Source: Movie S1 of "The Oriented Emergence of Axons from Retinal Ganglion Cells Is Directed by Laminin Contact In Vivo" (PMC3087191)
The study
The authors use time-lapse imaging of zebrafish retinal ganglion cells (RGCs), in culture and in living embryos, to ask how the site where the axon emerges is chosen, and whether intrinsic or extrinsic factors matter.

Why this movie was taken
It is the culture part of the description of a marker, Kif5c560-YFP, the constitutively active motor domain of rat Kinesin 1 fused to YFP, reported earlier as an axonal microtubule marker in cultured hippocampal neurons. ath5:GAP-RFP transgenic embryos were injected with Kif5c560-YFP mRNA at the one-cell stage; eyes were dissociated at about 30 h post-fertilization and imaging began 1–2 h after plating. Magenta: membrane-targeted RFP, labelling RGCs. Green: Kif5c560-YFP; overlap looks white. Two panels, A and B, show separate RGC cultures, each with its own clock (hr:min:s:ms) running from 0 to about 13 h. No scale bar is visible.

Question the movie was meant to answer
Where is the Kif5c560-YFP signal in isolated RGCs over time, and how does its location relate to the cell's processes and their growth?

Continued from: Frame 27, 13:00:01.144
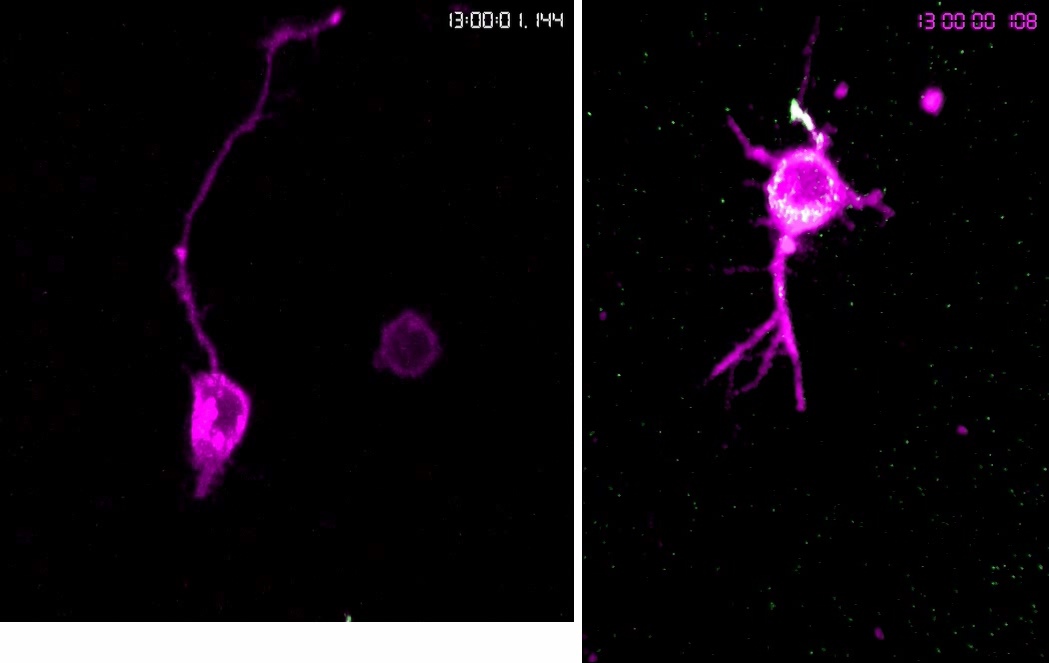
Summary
In these cultured RGCs, Kif5c560-YFP, a motor domain without cargo, probably collects where microtubules best support plus-end transport. That preferred site moved repeatedly before settling. The RGC in A began with motor at one pole, extended a neck there by 03:00, and by 04:30 had its motor beside and beyond the nucleus on the opposite side. The motor swung between the ends several times before entering the upper process at 09:00. That process more than doubled in length by 09:30 and gained about half again by 10:00, with motor in its growth cone and little in the soma. Motor stayed with it until 12:00, apart from 10:30, when the tip was probably out of view. A's panel ends at 13:00 with the long process present and no motor visible.

The RGC in B stayed multipolar through 13:00. Its motor wandered within the soma, entered neurites briefly from about 07:30, spread among several at 11:00–12:00, and packed one short upper neurite at 13:00. B's own clock then continues to 22:30, and the cell polarizes late. Motor visited an upper neurite (14:30), an upper-left one (15:00), the lower process (15:30), then split between lower and right-hand processes (16:00). From 16:30 it was in the lower process in every frame, with about 90% of the detected signal there until 19:00. Most other neurites were lost, leaving two motor-poor processes. The lower process lengthened by about half between 20:00 and 22:30, reaching roughly twice its 13:00 length, with motor near its tip.

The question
The movie answers this well for location. Kif5c560-YFP shifts within the soma and between poles or neurites (00:00, 05:00, 05:30, 12:30, 13:00), then concentrates distally in one process: in A from 09:00, in B from 16:30.

The link to growth is conditional. In both cells lasting occupancy accompanied sustained, axon-like outgrowth, and motor was there first: at the sample before A's fast extension, and about three hours before B's. Brief visits did not secure growth, and motor-poor neurites also lengthened. Two cells, half-hour sampling, a tip near the field edge, fading motor signal late in B and no independent axon marker leave causation and identity unsettled. Motor absence in A at 12:30–13:00 is ambiguous.

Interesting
1. Motor alternates between sites before one wins, between two ends in A and many neurites in B. Hippocampal neurons behave similarly, and proposed causes include actin waves [PMC4805541] and retrograde microtubule flow that keeps Kinesin-1 out of most neurites [PMC9635826]. I am confident of the relocation, but not that it is a regular oscillation. Imaging every minute with a plus-end marker such as EB3, and locally stabilizing microtubules, would test this.

2. A's motor follows one leading branch (09:30) while the fan of filopodia resolves into a slender shaft, and a second patch on a side stub (10:00) later disappears. Motor-favouring microtubules may select the surviving branch. Confidence is moderate for the association, low for cause. Local photoactivation of a microtubule stabilizer or destabilizer in one branch would test it.

3. Retention and outgrowth are separable. B's neurites lengthen with little motor and some shorten after filling, and its lower process holds motor from 16:30 but its reach fluctuates until about 20:00. A alone would suggest that occupancy triggers growth within half an hour. Imaging actin and microtubules together, with low-dose drugs and later axon markers such as Tau, would help.

4. B's upper-right neurite touched a stationary membrane-labelled particle at 07:00, and at 07:30 it was thick and filled with motor against it. A local contact cue is possible, but this is one event and confidence is low. Placing coated beads beside undecided neurites would test it.

